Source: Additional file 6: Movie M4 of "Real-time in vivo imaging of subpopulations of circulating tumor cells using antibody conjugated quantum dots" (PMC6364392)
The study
The authors grow tumors from fluorescent human pancreatic cancer cells (BxPC3 expressing RFP or GFP) on the earlobes of BALB/c nude mice. With multiphoton microscopy they film, in the anaesthetised animal, nearby blood vessels and any circulating tumor cells (CTCs), and use antibody-conjugated quantum dots to mark chosen cell types.

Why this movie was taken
To image platelets and CTCs at the same time. Platelets were labelled by tail vein injection of anti-CD41 quantum dots. In the caption platelets are red and CTCs green, with CTC trajectories drawn as green traces. The text names the platelet label as Qdot 525, so the displayed colours may be assigned rather than true emission colours; which BxPC3 line was used here is not stated. Single panel; printed clock from 0.000 to 19.933 s; scale bar 30 µm.

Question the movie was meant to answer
How do platelets and CTCs each move through a vessel near the tumor, how do their speeds compare, and is there any association between them?

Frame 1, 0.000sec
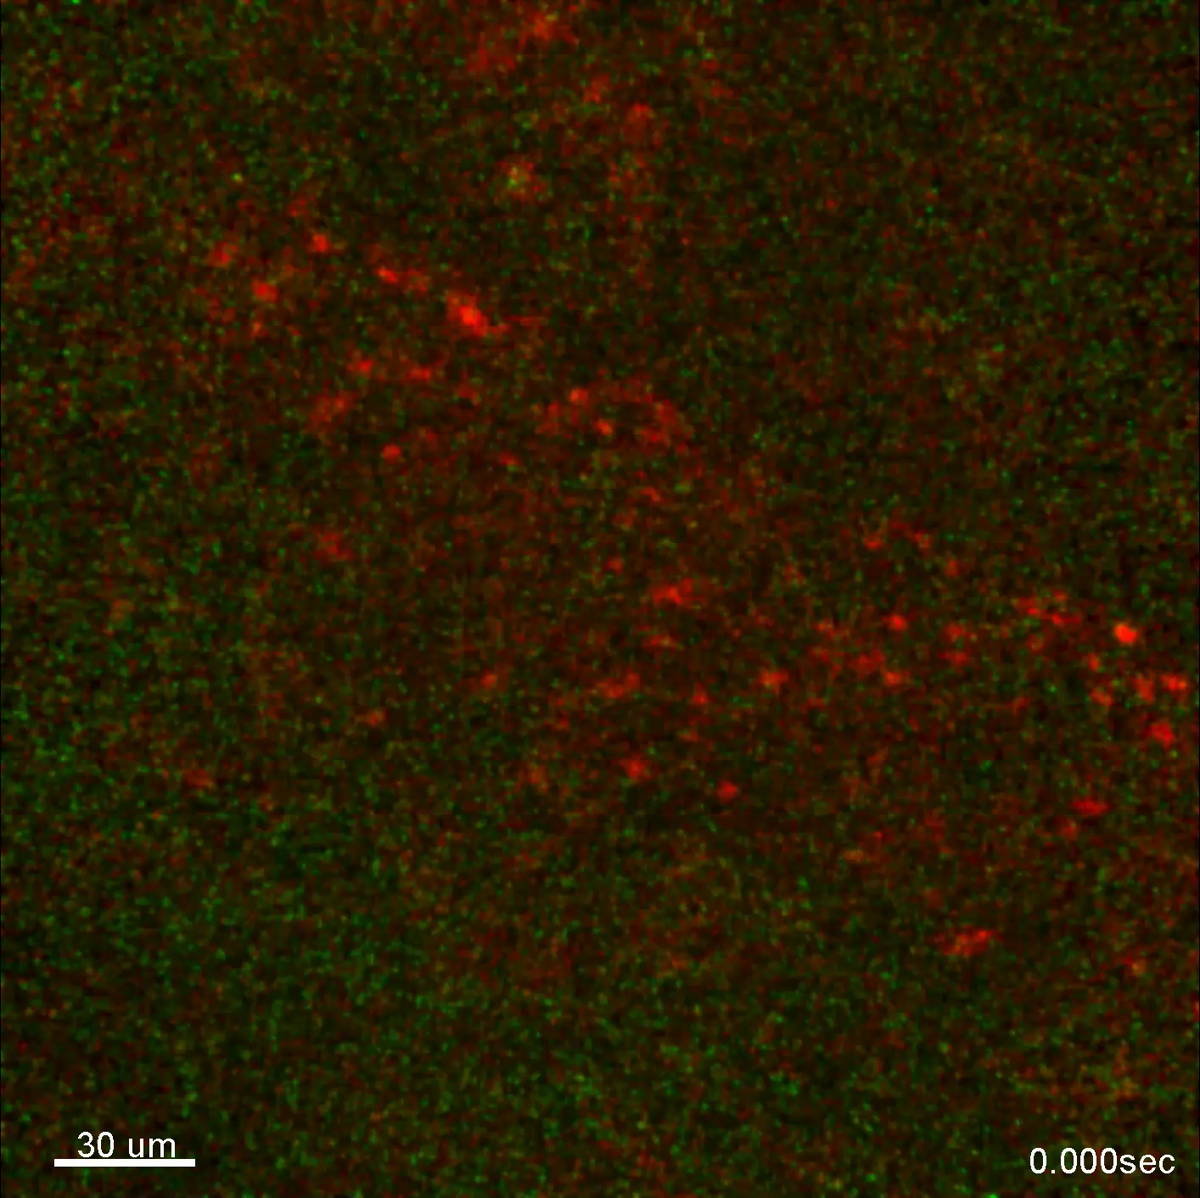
Platelets carrying anti-CD41 quantum dots are spread through blood near a BxPC3 tumor in the mouse earlobe. CD41 is integrin αIIb, the platelet half of the fibrinogen receptor αIIbβ3, so the label marks platelets whether resting or activated. In flowing blood generally, red cells crowd the centre and push platelets toward the wall, where they can sample the endothelium. Tumor cells that enter the blood are much larger, and in other work platelets that bind them shield them from shear and immune attack and help them arrest. The movie asks whether that partnership is visible here, or whether the two cell types simply travel separately at their own speeds.

At this moment, scattered platelets form a broad, slanting band, probably the lumen of a venule many platelets wide, although no wall is labelled. Most signals are discrete spots a few micrometres across, consistent with single platelets widened by blur and motion. A few larger patches, about 10 µm long, could be small aggregates, neighbouring platelets or smearing during the scan. No plug fills the band. I cannot identify a CTC: the tumor-cell channel shows only fine speckle at noise level. One frame cannot tell flowing platelets from adherent ones, nor give flow direction.

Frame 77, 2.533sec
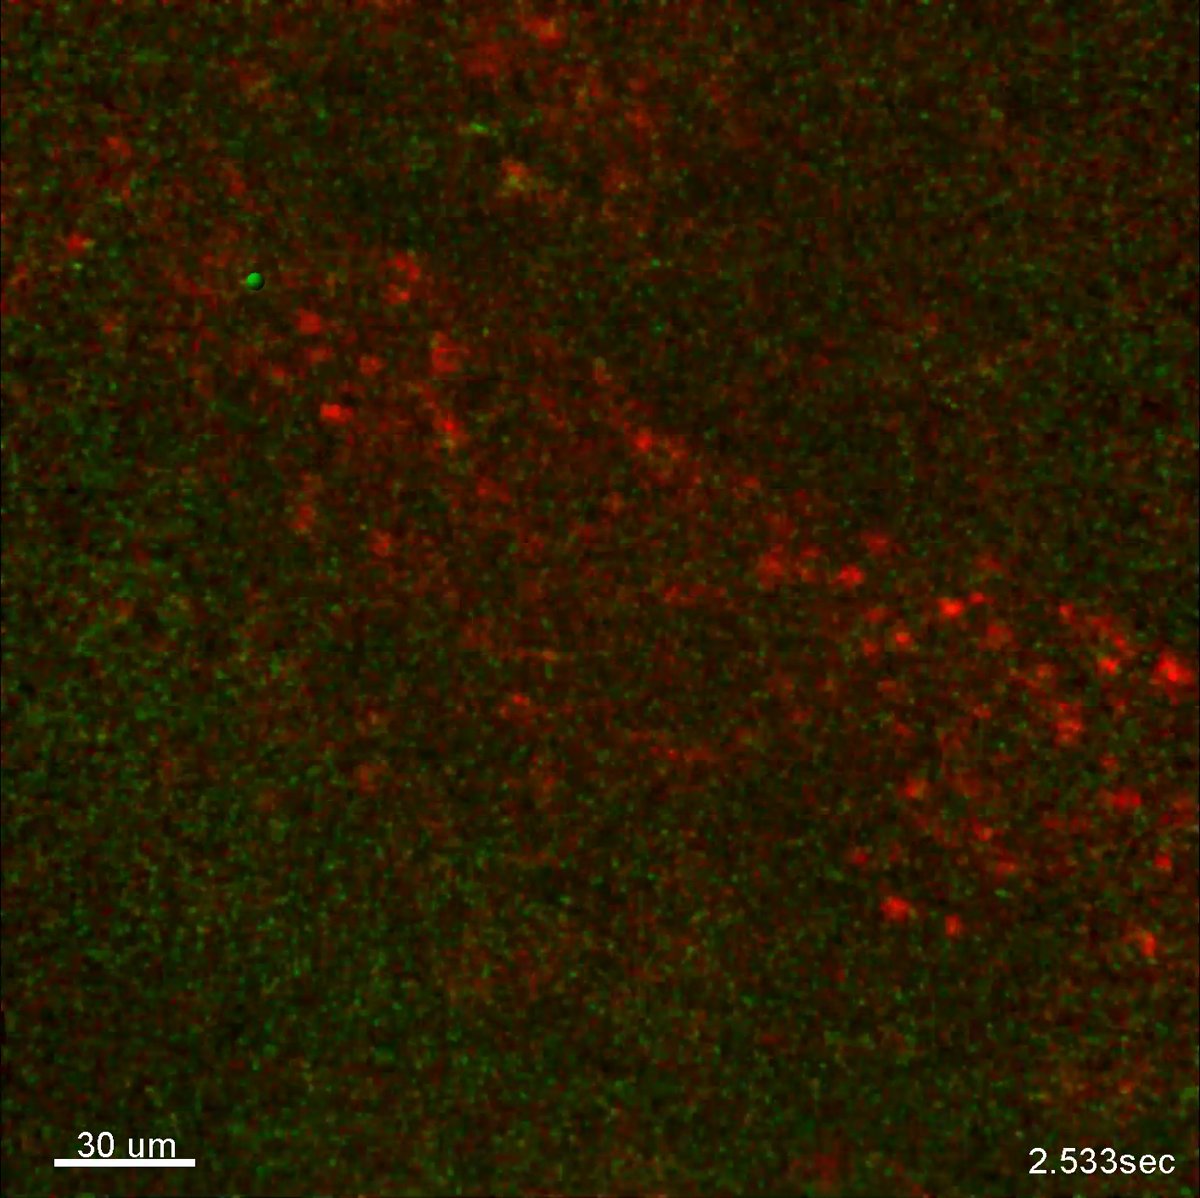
Blood is carrying most platelets along the vessel, while two platelets beyond its lower margin move against it and then stall. Mid-stream platelets surge to roughly 900 µm/s near 0.25 s, then settle to a pulsing flow mostly between 100 and 400 µm/s. During that surge the pair, touching at the start, separates and drifts about 6-16 µm upstream, then rests from 0.43 to 2.53 s. Motion opposite to the main stream suggests a narrow side vessel whose own flow has nearly stopped, more than adhesion to this vessel's wall. The pair gathers no visible aggregate.

The first marked CTC runs about 53 µm along the vessel axis between 0.10 and 0.23 s, at 220-320 µm/s and then about 730 µm/s as the platelets around it surge. A second, marked from 0.77 to 0.87 s, averages about 240 µm/s, again close to its neighbouring platelets. A third has just been marked far upstream. Blood is therefore carrying these cells rather than letting them roll. None has a clear platelet cluster beside it, but the drawn spheres, about 3 µm wide, do not show cell size and may hide attached platelets.

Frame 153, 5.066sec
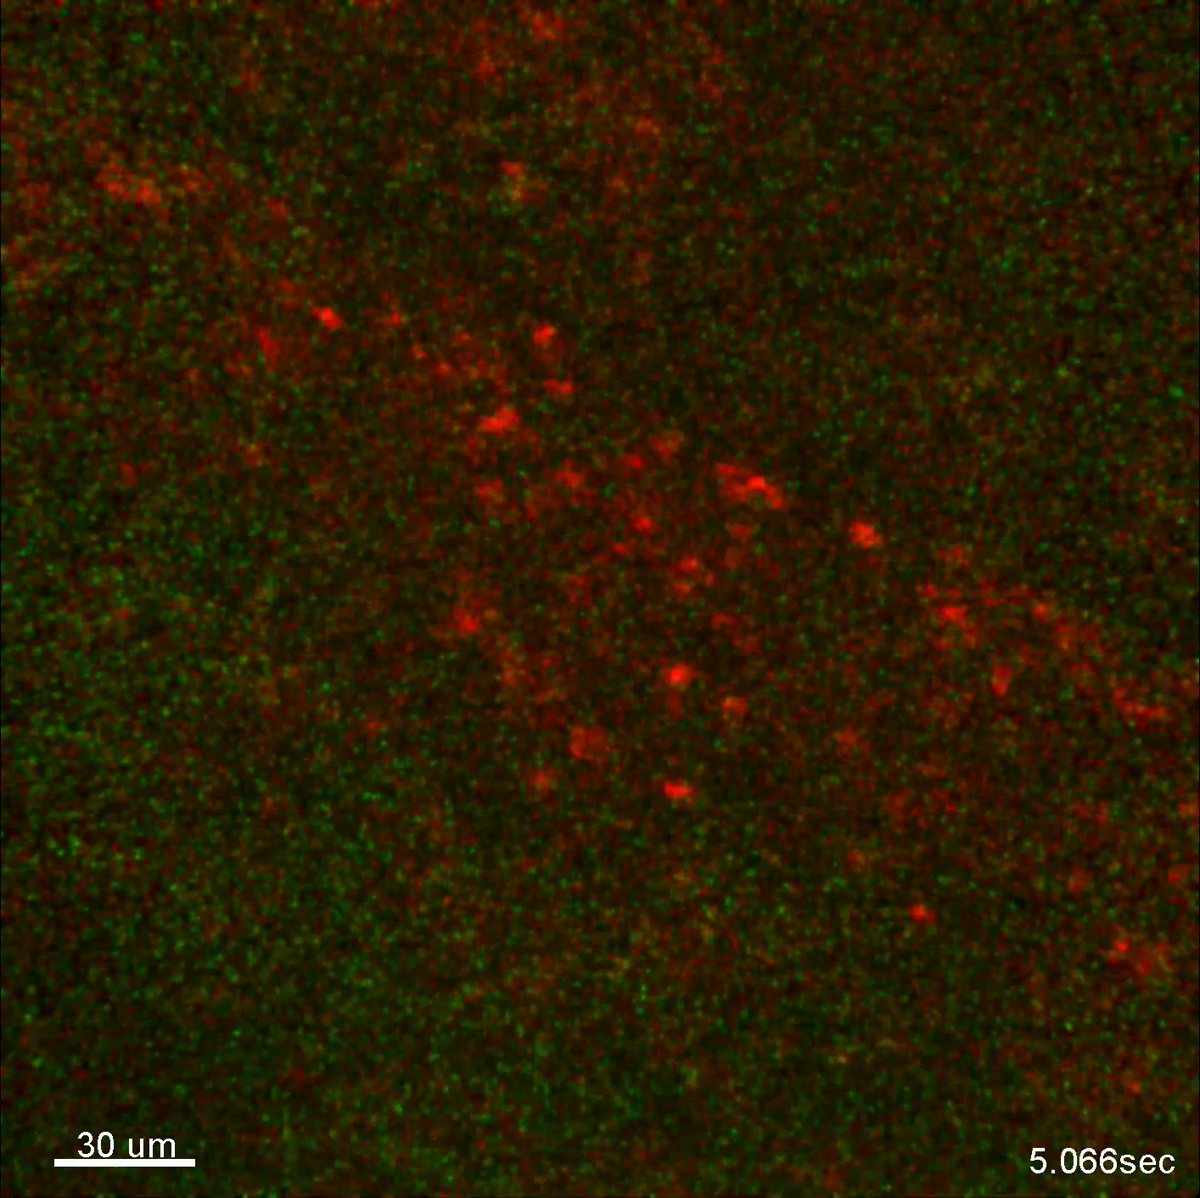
A flow surge carries the third CTC and a side-vessel platelet forward at the same moment. The CTC moves at only 120-145 µm/s until 2.60 s, then at about 280-610 µm/s as platelets surge near 2.65 s, covering about 96 µm by 2.83 s if one unmarked frame is bridged. Another CTC, marked from 2.93 to 3.27 s, starts to one side of that path, so it is probably a different cell; it averages about 140 µm/s, much like the platelets around it. Both are carried rather than rolling or arresting. A platelet lies about 7 µm from this second cell's centre at 2.97 s, but none is closer than about 11 µm by 3.03 s, which argues for passing proximity over stable binding, though platelets under the marker would be hidden.

The same surge breaks up the stalled pair beyond the lower margin. One platelet runs about 30 µm upstream in under 0.2 s, while the other shifts only about 6 µm. The runner then hovers from about 2.9 to 5.0 s, swinging some 13 µm forward and back with a ripple of five beats per second. A tether would not let it swing so far; pulsing fluid in a nearly stalled side vessel would. It departs upstream as a new surge begins at about 5.03 s. No aggregate forms.

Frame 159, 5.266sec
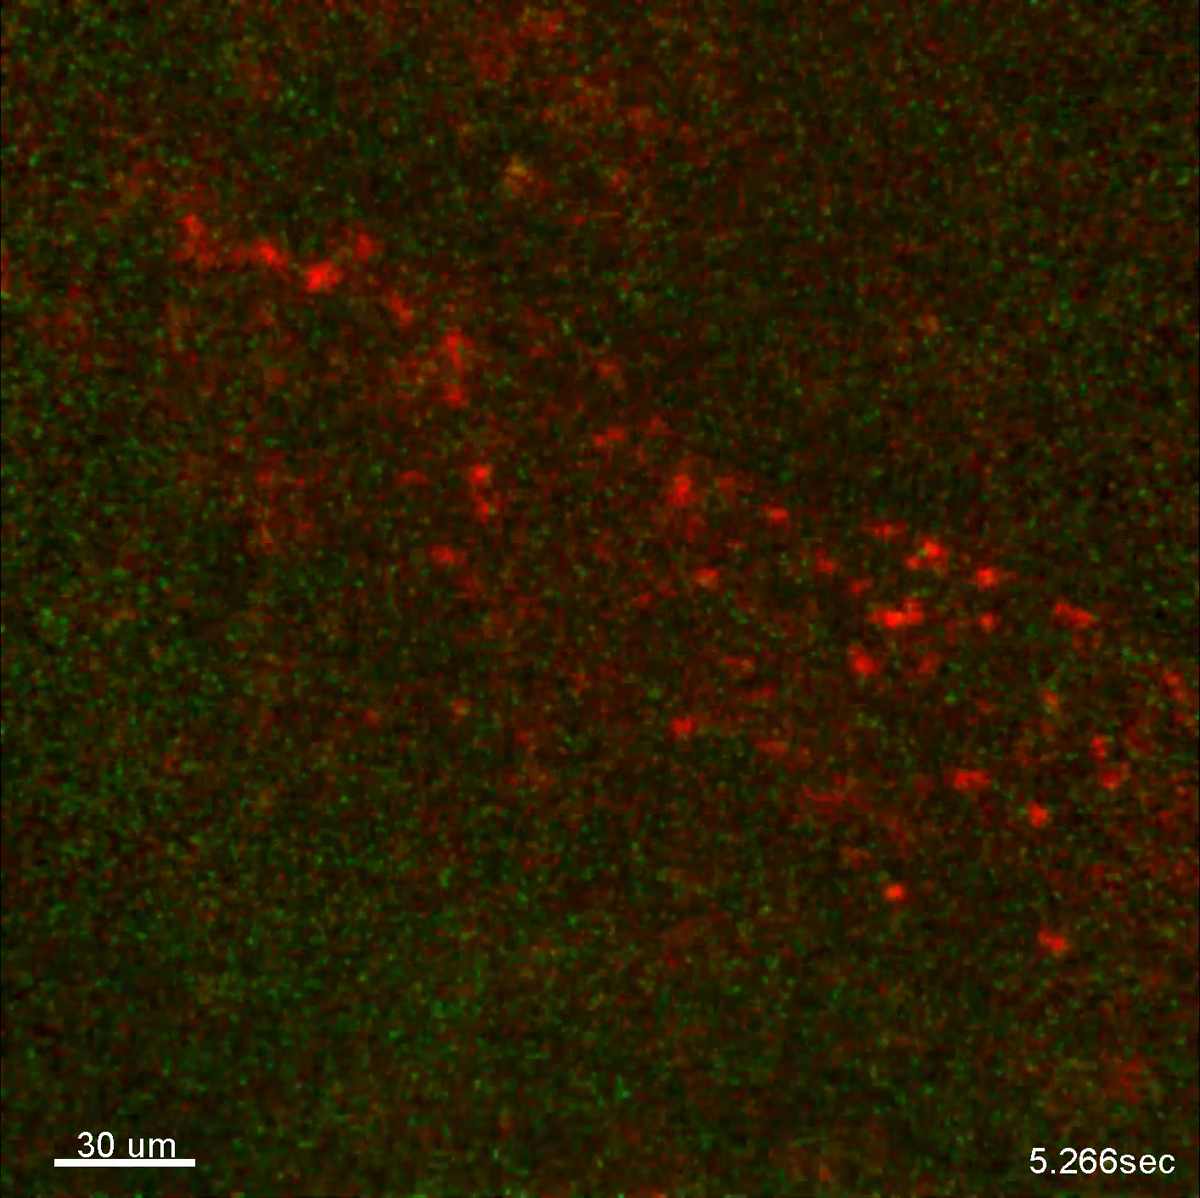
Blood flow is falling back from a surge, because the platelets' speeds drop together. At this short frame spacing, single platelets can be followed. One in mid-stream drops from roughly 550 to 250 µm/s, and another nearer the lower margin from about 390 to 150 µm/s. A third slows at the same time without making contact with anything visible. Shared slowing points to a fall in driving pressure rather than to each platelet tethering. This is the third large surge, after those near 0.25 and 2.65 s; a spacing of about 2.4 s fits a slow breath far better than a mouse heartbeat.

Two platelets beyond the lower margin drift the opposite way, about 7 and 17 µm, also slowing. A stationary patch outside the stream stays put, so tissue movement does not explain this. They probably lie in the narrow counter-flowing side vessel inferred earlier, which evidently feels the same pressure change.

No CTC is marked, so association cannot be judged here. The earlier CTC runs, from about 120 to 730 µm/s with the largest values inside surges, overlap the range of these platelets, consistent with both being carried by blood.

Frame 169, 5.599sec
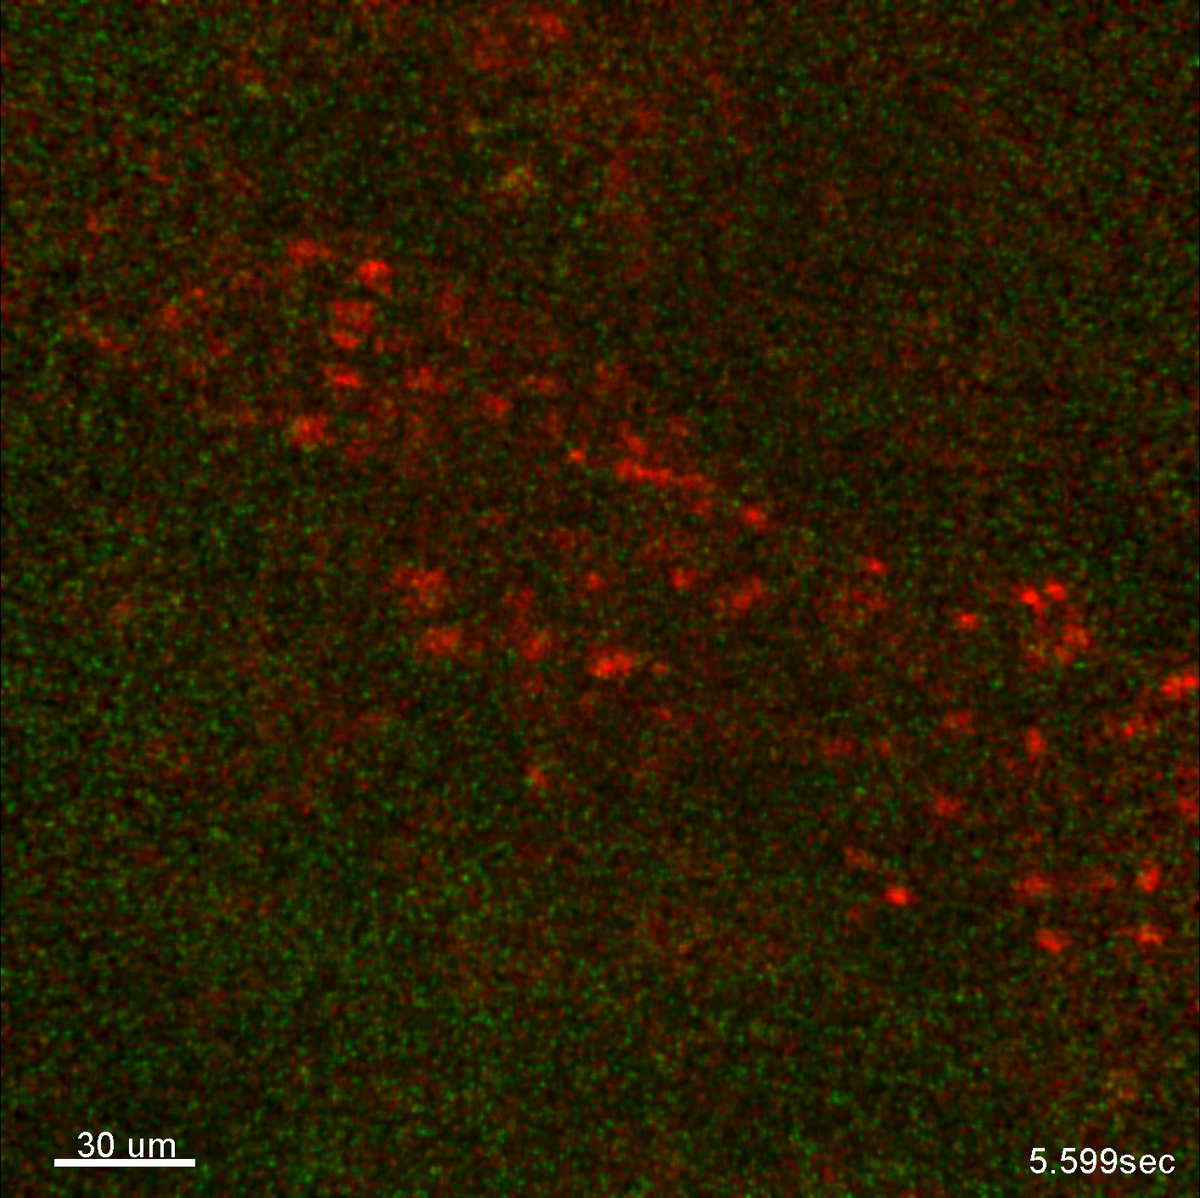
Blood keeps carrying most platelets at a lower speed, now with a smaller, quicker pulse, while two in the side vessel come to rest. Those followed within the stream cover roughly 120 to 270 µm/s on average, but platelets across the whole width jump together to about 220-440 µm/s at 5.37-5.43 s and again just before 5.60 s. Beats about 0.2 s apart fit an anaesthetised mouse's heart. They ride on the tail of the larger surge, which lasted about 0.3 s and fits breathing better, so two rhythms probably drive this flow.

Speed also depends on position: from 5.433 to 5.599 s, one platelet averages about 135 µm/s, while another farther inside the stream averages about 235 µm/s, as expected if wall drag slows the outer layers.

The two resting platelets, the pair just seen drifting backward, shift by only about 1 µm as others travel past. They stopped as the surge faded, as the earlier pair did, so a side vessel that advances in steps explains them without adhesion. Neither gathers a growing aggregate. No CTC is marked.

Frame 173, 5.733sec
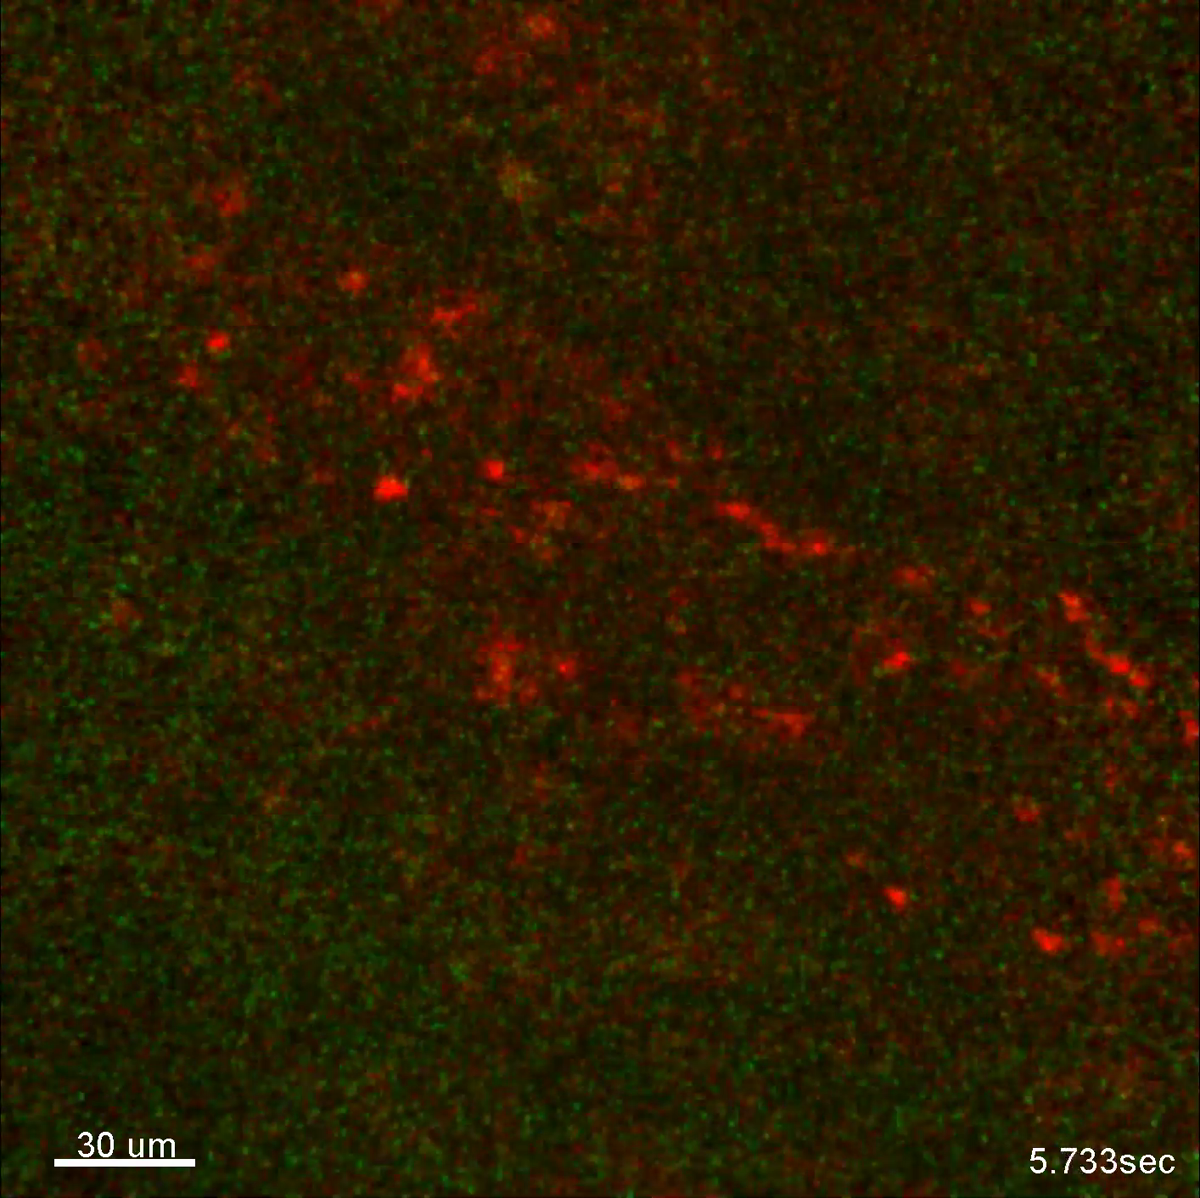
The heartbeat drives these quick, shared speed changes, riding on the slower breathing-like surge that preceded them. Three well-separated platelets, near each margin and farther downstream, average about 420 to 440 µm/s at first, fall to roughly 160 to 190 µm/s by 5.699 s, then rise to about 255 to 345 µm/s by 5.733 s. A pulse about 0.2 s after the one at 5.4 s fits a cardiac cycle. It does not replace breathing as the likely cause of the larger surge near 5.1 s, because that one was bigger, lasted about 0.3 s and followed its predecessor by about 2.4 s.

A slower platelet far upstream follows a weaker version, averaging about 160 µm/s. The row near the upper margin travels downstream but changes length and shape, so it is probably separate platelets lined up by flow rather than a rigid aggregate.

The two resting platelets move no more than about 1 µm while a neighbour passes within about 20 µm. In a narrow side vessel whose flow has stalled, little of the heartbeat would reach them, so their stillness does not require tethering. No CTC is marked.

